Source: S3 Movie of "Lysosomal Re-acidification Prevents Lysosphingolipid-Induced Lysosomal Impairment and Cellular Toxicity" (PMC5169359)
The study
The authors apply lipids that accumulate in lysosomal storage disorders to cultured oligodendrocyte/type-2 astrocyte progenitor cells (O-2A/OPCs) and test what they do to lysosomes and cell behaviour. Psychosine (Psy) is the lipid that accumulates in Krabbe disease.

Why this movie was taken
It is one of three matching live recordings (vehicle, bafilomycin A, Psy); this one is 1 μM Psy. Purified rat O-2A/OPCs are loaded with a ratiometric lysosomal pH dye (by the methods, LysoSensor Yellow/Blue dextran, read at 450 and 521 nm on a confocal microscope). Signal appears in green and blue; the paper does not say which display colour is which emission band, and its methods call 450 nm acidic and 521 nm alkaline. Single panel; the printed clock runs from 0 to 4 min 55 s, with about 62 distinct frames (roughly 5 s apart, estimated). Scale bar 50 µm. The exact moment Psy was added is not stated.

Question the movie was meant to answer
Does the lysosomal pH dye signal change during the first minutes of Psy exposure, and if so, how?

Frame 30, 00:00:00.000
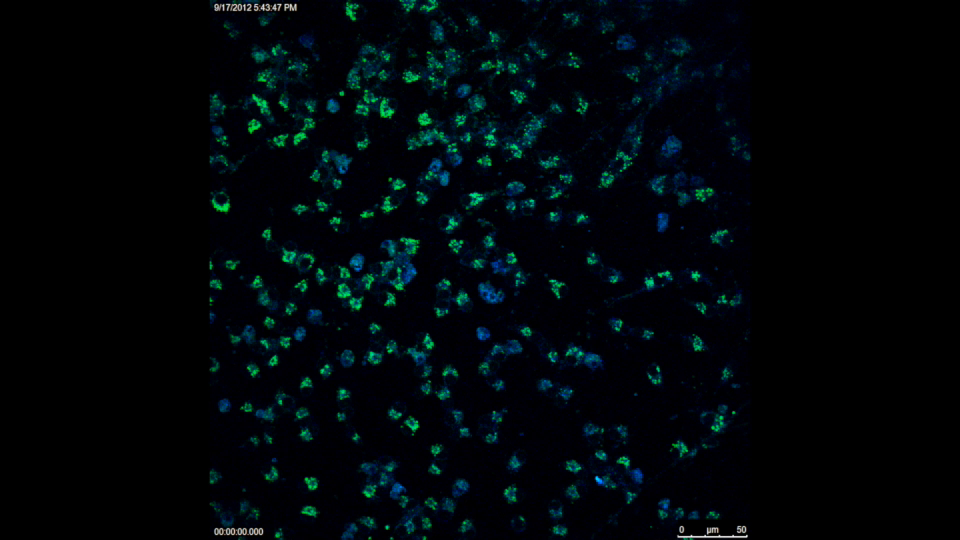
These are purified O-2A/OPCs, the progenitors that give rise to oligodendrocytes, with their lysosomes loaded through endocytosis of a dextran-linked pH dye. In such cells the V-ATPase pumps protons into the lysosome against leak, holding the lumen near pH 4.5-5, where acid hydrolases work. Galactosylceramidase normally degrades psychosine there; in Krabbe disease it fails and this cationic, membrane-active lipid builds up. The experiment asks whether 1 μM Psy disturbs that proton balance within minutes, perhaps by buffering protons, making the membrane leaky or impairing the pump.

At clock zero most cells keep the dye in discrete puncta packed on one side of a dark, round nucleus, as expected for intact perinuclear lysosomes, and one emission band dominates these puncta. A few carry puncta into elongated processes. A minority instead show diffuse signal across the cell body, weighted toward the other band; these are probably damaged or dying cells with dye or autofluorescence outside lysosomes, so they are poor pH reporters.

The punctate cells are therefore the useful baseline, though Psy may already be present. Because the band-to-display assignment is not given, and this dye is usually described as emitting at longer wavelengths in acid, opposite to the stated convention, one frame cannot give absolute pH.

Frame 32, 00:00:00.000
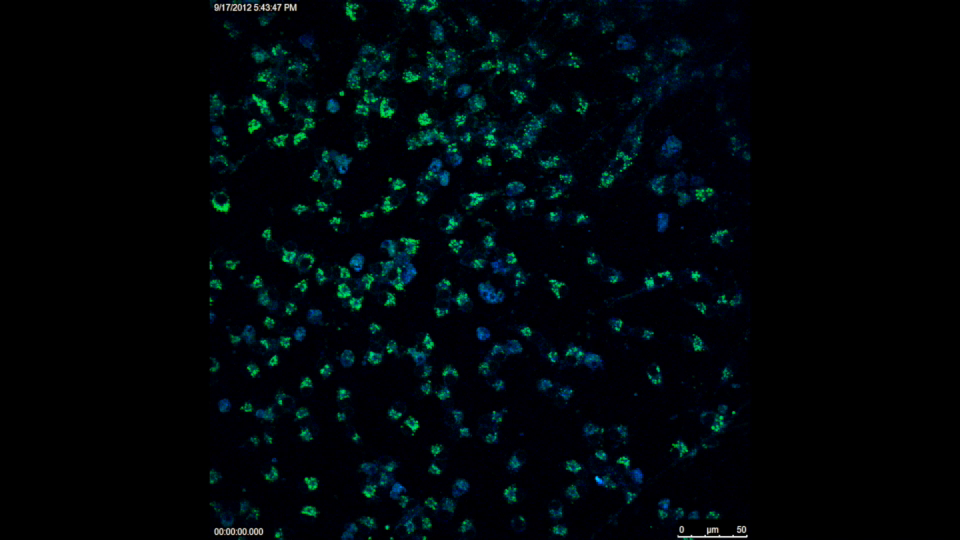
The lysosomes have had no time to respond here: the printed clock and date stamp are still at zero, so this is the same recorded moment held on screen. Every perinuclear cluster, every lysosome-bearing process and the few diffusely labelled cells match the earlier view, and the balance between the two emission bands is unchanged within the punctate cells. This stillness says nothing about whether psychosine is slow to act or whether the V-ATPase is compensating for it. It only fixes the reference state, with dye confined to lysosomes in most progenitors, against which a real shift in band ratio must be judged once the clock advances.

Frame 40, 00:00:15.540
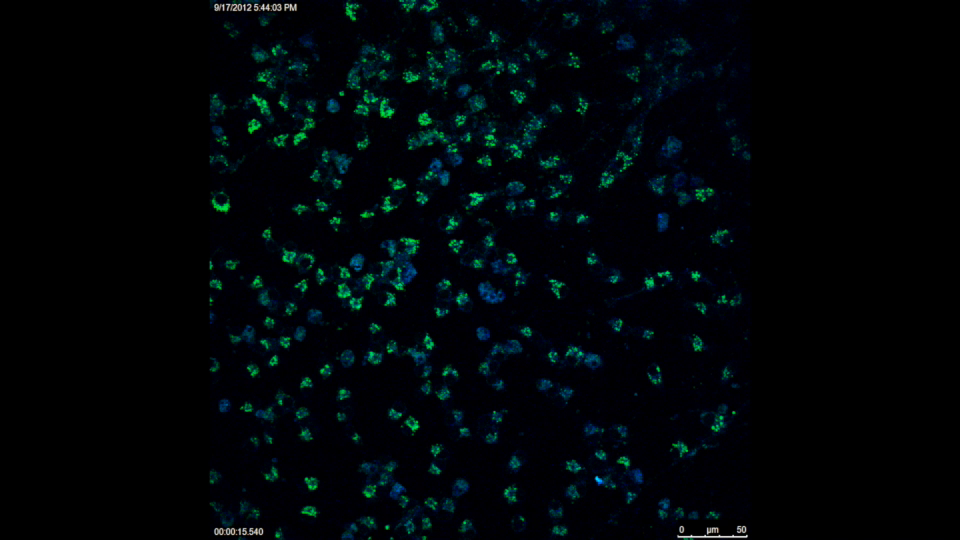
Fifteen seconds into the recording, the lysosomes still hold their places, but the dye signal has already begun to fall. The perinuclear clusters remain tight and punctate in the same cells, with only slight rearrangement of individual puncta, so there is no sign of dye spilling into the cytosol through ruptured membranes.

In the puncta, the dominant band drops by about 8% and the other by about 14%. The diffusely labelled cells and the haze around clusters lose more, close to a fifth, and lose it about equally in both bands. A shift confined to lysosomal pH should change the puncta and spare the diffuse cells, whose signal probably does not come from intact lysosomes. Because they fade faster than the puncta, photobleaching explains much of this step at least as well as psychosine. The puncta stay sharp, so general loss of focus is less likely.

The V-ATPase may well still be keeping pace with proton leak, but one step cannot show that. A change larger in puncta than elsewhere, and absent from vehicle, would be more convincing.

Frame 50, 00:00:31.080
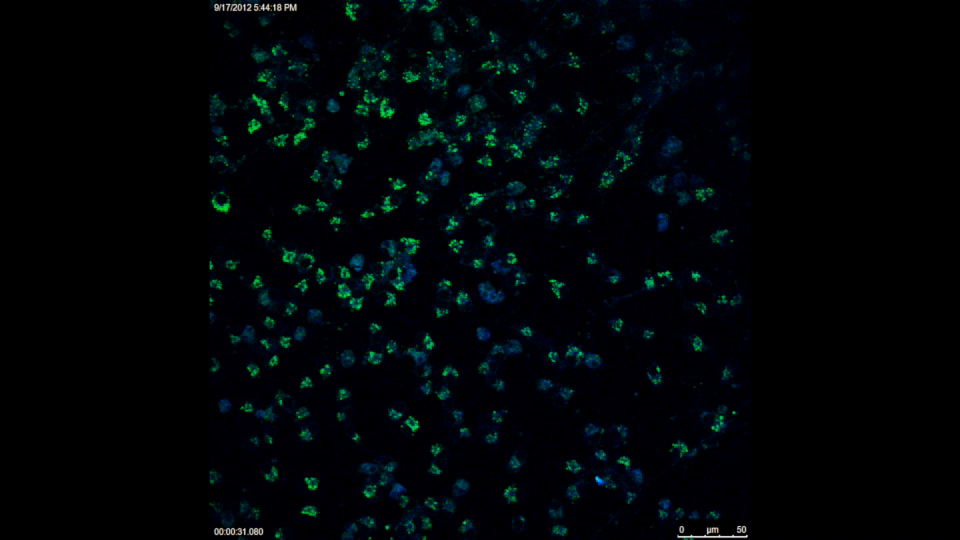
Half a minute in, the lysosomes show no visible rupture. The same progenitors keep tight perinuclear clusters, and individual puncta shift only slightly within them, consistent with short-range jostling, although samples about 15 s apart are too coarse to identify motor-driven runs.

The dye is dimming quickly. Since clock zero the puncta have lost about 13% of their dominant band and 22% of the other, so their band balance has moved roughly a tenth toward the dominant one. The vehicle recording loses only about 4-5% of each band over the same half minute, so more than routine fading may be happening here. Yet the diffuse cells and the surrounding haze have lost about 30%, the diffuse cells equally in both bands, which argues against a purely lysosomal response.

Bleaching of dye or autofluorescence outside lysosomes fits that shared loss. Part of the shift in puncta could also come from losing haze of the other band that overlaps them. A small pH shift could be hidden beneath it; the V-ATPase's contribution cannot be read from this.

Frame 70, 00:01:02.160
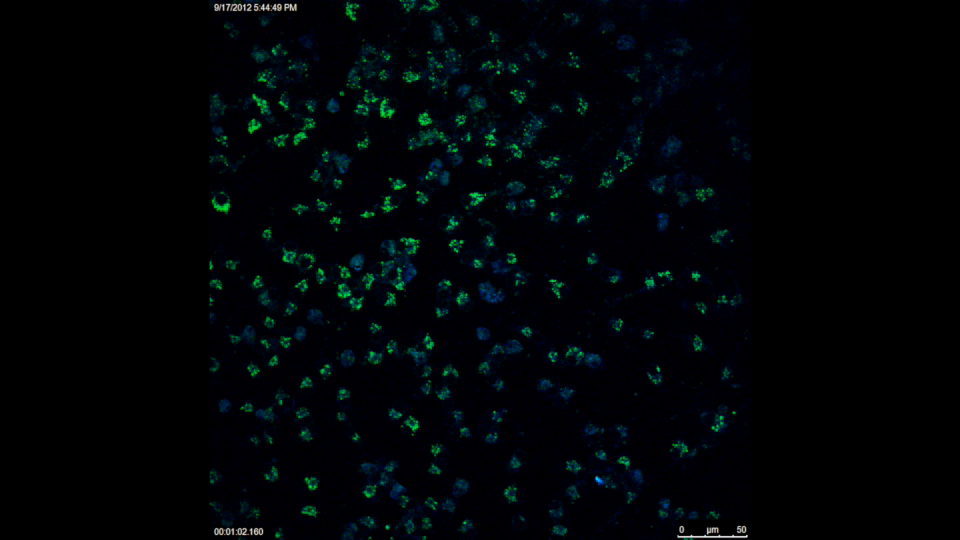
The lysosomes remain intact at one minute. The same perinuclear clusters persist almost punctum for punctum, still dominated by the same band, without dye spreading through the cytosol.

The fade continues without a step and is beginning to slow. Puncta are now about a fifth dimmer than at clock zero in their dominant band and about a third dimmer in the other, and the diffuse cells are down about 40% in both. At the same clock time puncta in vehicle have lost 7-8%, and those in bafilomycin, which blocks the V-ATPase, about 13-17%. The psychosine-treated progenitors are therefore losing signal fastest, but so are their diffuse cells, so a faster bleaching rate in this field is as plausible as a lysosomal pH change.

The time course offers a limited hint about mechanism. In other cells, weak bases such as ammonium or chloroquine raise lysosomal pH within seconds to a minute or so. A gradual change would suit a lipid that must first enter membranes and traffic to lysosomes, but this curve is steepest at the start, as bleaching usually is.

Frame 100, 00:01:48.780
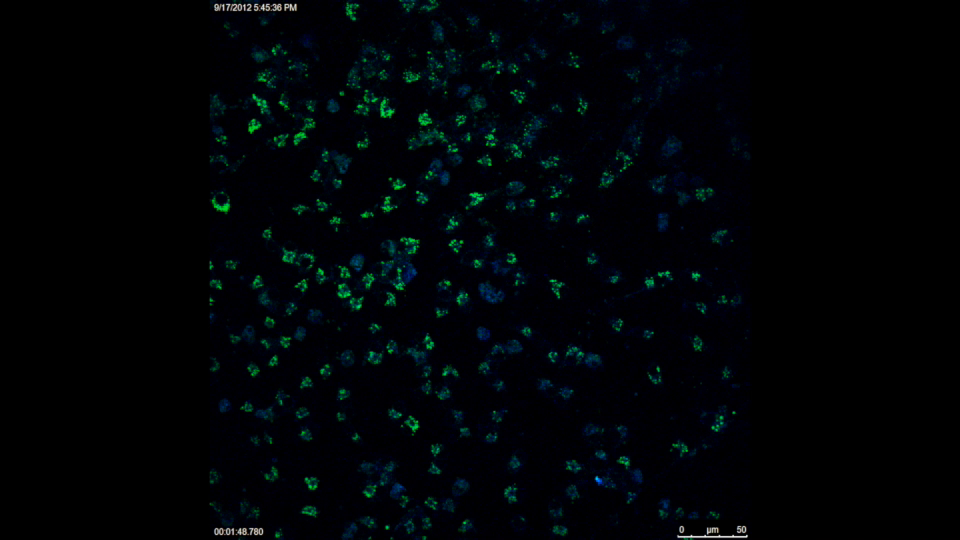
Between one and nearly two minutes, the progenitors' lysosomes stay intact. The same perinuclear clusters persist without dispersing, swelling into vacuoles or spilling dye, and the same band still dominates their puncta. The fade continues more slowly: puncta are now about a quarter below their starting level in the dominant band and nearly 40% below in the other, while the diffuse cells have lost about half of both. The band balance within puncta, which shifted during the first minute, barely moves now. Because the diffuse cells share the loss and lose more, bleaching remains at least as good an explanation as a lysosome-specific pH change.

This slow course bears on how psychosine could act. Lysosomes in other cells have buffering capacities of tens of millimolar per pH unit, so 1 μM of a weakly basic lipid would need enormous accumulation to soak up enough protons directly. Membrane leak or reduced V-ATPase activity is probably more plausible, and either could raise pH gradually: even with the pump blocked, loss of the gradient depends on how fast protons leak out. Such a drift could still be hidden beneath this fade.

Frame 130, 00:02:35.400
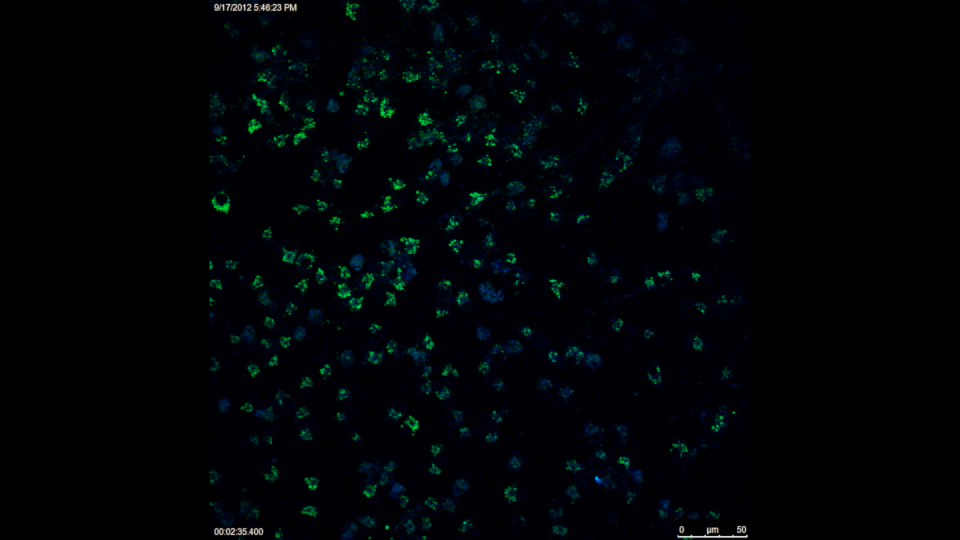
The progenitors' lysosomes are still holding their dye and positions at two and a half minutes. The perinuclear clusters keep nearly the same arrangement of puncta, so psychosine has caused no visible rupture or lysosome dispersal.

The puncta are now about a third dimmer than at the start, and the further loss since 1 min 49 s is uneven. The elongated cell's puncta lose about a fifth of their dominant band in this interval, weakly loaded clusters about a tenth, and the brightest clusters only about 5%. Cells could differ in psychosine uptake or V-ATPase reserve, but several of the dimmer cells lie near one another, so uneven illumination or a slight focal tilt is at least as likely.

Neither band brightens within puncta, but this does not rule out a large pH change. LysoSensor dyes become brighter when protonated (PMC5566985), so alkalinisation could appear as dimming, and the bafilomycin recording likewise shows both bands falling with no brightening band. Dimming alone cannot separate lost acidity from bleaching.

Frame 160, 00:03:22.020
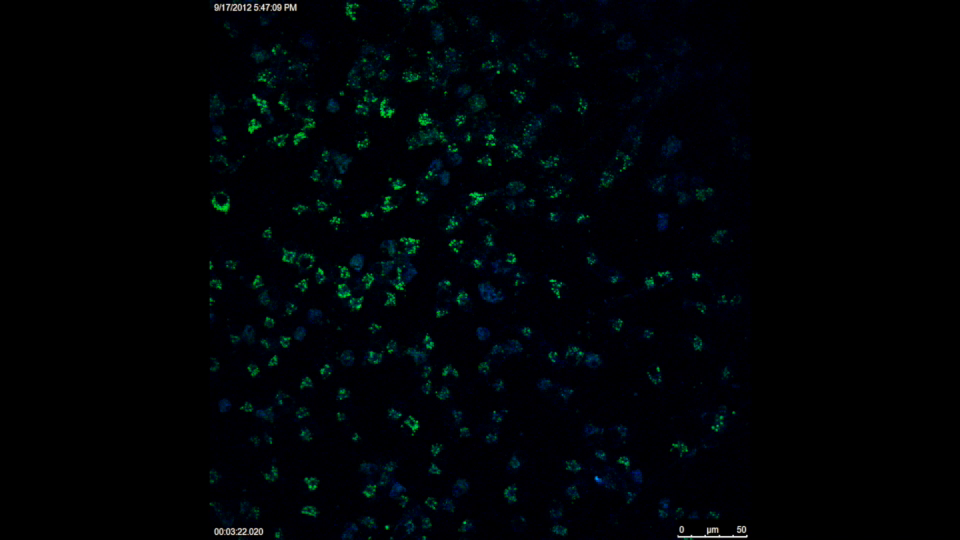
The lysosomes show no new kind of response between about two and a half and three and a third minutes, only a continuing slow loss of signal. The progenitors keep the same perinuclear clusters, and the same band still dominates their puncta. A typical cluster loses about another 6% of that band, and nine in ten clusters go down, so this is a shared trend and not flicker. The elongated cell falls by about the same fraction as the rest, which lends little support to the idea that it was selectively losing acidity during this interval.

Keeping the dye inside puncta has a limited meaning. The dextran carrier is far larger than a proton, so its retention argues against gross membrane permeabilisation but does not rule out a small proton leak caused by psychosine entering the membrane. The V-ATPase could offset such a leak by pumping harder, leaving luminal pH nearly steady. Equally, too little psychosine may have reached the lysosomes yet. The persistent clusters cannot separate these possibilities, or exclude a small ratio drift beneath the fade.

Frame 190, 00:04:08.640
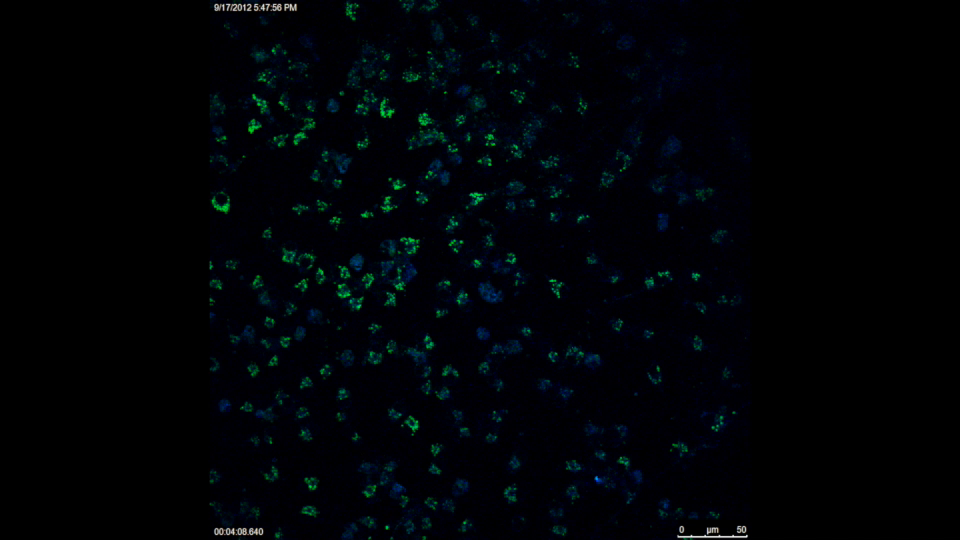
The progenitors' lysosomes remain intact past four minutes. Their perinuclear clusters keep nearly the same arrangement of puncta, still dominated by the same band. The slow dimming goes on: a typical cluster loses about 8% more of its dominant band, and the elongated cell about a fifth, leaving it at roughly 40% of its starting level. The other band hardly falls now, so the balance within puncta is drifting back toward where it began.

Many diffusely labelled cells look more weighted toward their dominant band at the last sample. Part of that jump may be image coding, but it sits on a slow drift in the same direction since the start, and diffuse cells in vehicle drift that way too. It therefore probably reflects unequal bleaching or a faint display floor outside intact lysosomes, and says little about luminal pH or psychosine.

Psychosine has caused no abrupt change in the dye within lysosomes during this interval. A shift completed before recording, or a gradual one hidden by the fade, remains possible.

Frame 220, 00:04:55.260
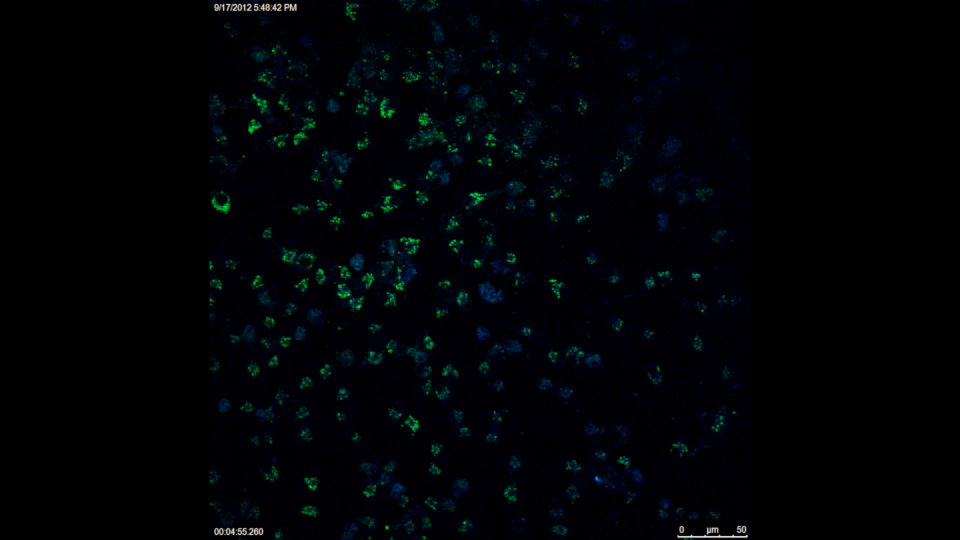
The progenitors' lysosomes end the recording at almost five minutes intact, clustered beside their nuclei and dominated by the same band, with only slight jostling of puncta. Their signal has not stayed steady: puncta have lost about 44% of the dominant band and 48% of the other since clock zero, mostly early and without any abrupt step. Their band balance, which moved about 15% toward the dominant band in the first minute, is back within a few percent of its start. The diffusely labelled cells have dimmed further, to about 35% and 46% in their two bands, and slip back only partly from their shift at four minutes.

The matched recordings make this loss interesting. Puncta lose only about 11-17% in vehicle and about 30% with the V-ATPase blocked by bafilomycin. Excess dimming with psychosine could include alkalinisation, because these dyes are brighter when protonated. But the diffuse cells here also fade more than in either control, so stronger bleaching in this single field could produce the same ordering. Intact puncta argue against rapid rupture; they cannot be taken as normal acidity.

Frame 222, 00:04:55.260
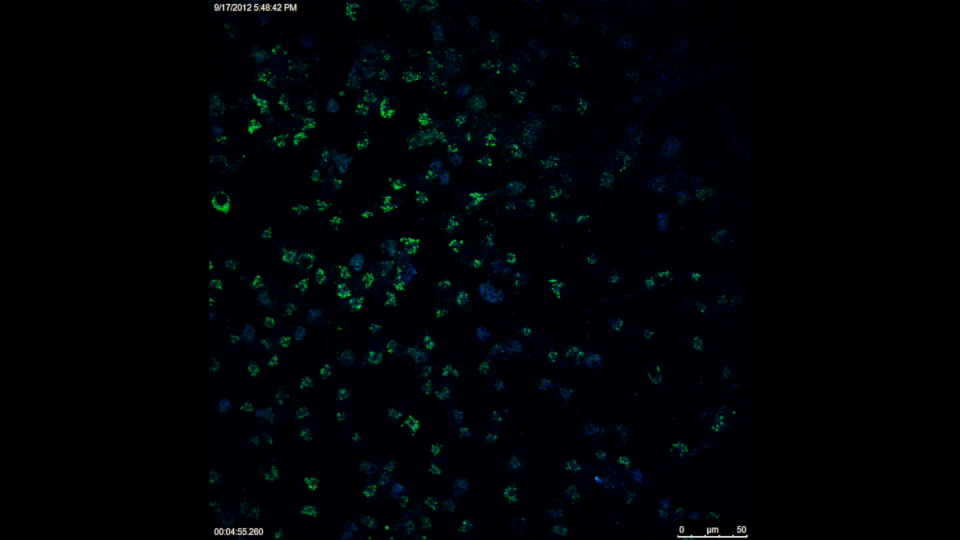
The lysosomes had no further time to respond here: the clock and date stamp are unchanged, so this is the final recorded moment held on screen. The perinuclear clusters, their individual puncta and the diffusely labelled cells all match the previous view, and so does the balance between the two emission bands. This stillness adds no evidence that the progenitors' V-ATPase is keeping up with proton leak.

The observed response therefore ends just short of five minutes, with lysosomal clusters in place, their dye signal roughly halved, and the band balance within them close to its starting value. Psychosine probably needs to partition into membranes and reach the lysosome before it can disturb proton balance, so a slower rise in pH could lie beyond this window. An earlier change also remains possible, because the time of addition is unknown and no pH calibration ties these displayed bands to luminal pH.

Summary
Lysosomes in these O-2A/OPCs hold an endocytosed dextran-linked pH dye. In general, the V-ATPase keeps the lumen acidic against proton leak, and psychosine, a cationic membrane-active lipid, could upset that balance. At clock zero, most progenitors have dye-filled puncta beside the nucleus, dominated by one emission band, while a minority label diffusely and are probably damaged.

Both bands fade from the first 15 s, fastest at the start and without a step. Puncta lose about 13% of their dominant band and 22% of the other by 31 s, and about 44% and 48% by 4 min 55 s. Diffuse cells and the haze around clusters fade faster, at first equally in both bands. The balance within puncta moves about 15% toward the dominant band during the first minute, holds, then returns to within a few percent. Lysosomes keep their positions, with no visible rupture, dispersal or swelling.

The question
The dye signal does change: it roughly halves in both bands, with a small, temporary shift in their balance. Over the same five minutes, puncta lose about 17% and 11% in vehicle, and about 30% of each band in bafilomycin. The loss is therefore larger with psychosine than with either comparison. These dyes brighten when protonated (PMC5566985), so alkalinisation could contribute to dimming.

A psychosine-driven pH rise is not established, however. Diffuse cells also fade most in this movie, each condition is one field, and illumination settings are unknown, so stronger bleaching could give the same ordering. The balance does not shift steadily or reverse, and bafilomycin's own ratio hardly moves in the displayed movie, so a flat ratio here is not evidence of normal acidity. Band assignment, calibration, addition time and repeated fields are needed.

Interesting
Cells differ in how well they keep their signal. The elongated cell's puncta fall to about 35% of their start, while one cell with lysosomes ringing its nucleus keeps about three quarters. V-ATPase reserve or psychosine uptake might differ. But the extra loss lies on one side of the field, and vehicle puncta also fade somewhat more on that side, so optics are a likely contributor; brighter clusters retain only slightly more than dim ones. Repeating with the field rotated, and bleaching controls, would test it.

Lysosome clusters barely rearrange in five minutes, and those in vehicle and bafilomycin are about as stationary. Perinuclear persistence is therefore probably normal for these progenitors, through dynein or tethering, and gives no sign that psychosine slowed transport. I am confident at 15 s sampling; faster imaging would be needed for single runs.

Diffusely labelled cells persist from the start without obvious conversion of punctate neighbours. They also occur in vehicle and bafilomycin, so psychosine is not needed to produce them. They may be dying cells or a different cell state. Viability dye, lineage markers and unloaded cells would separate these options.

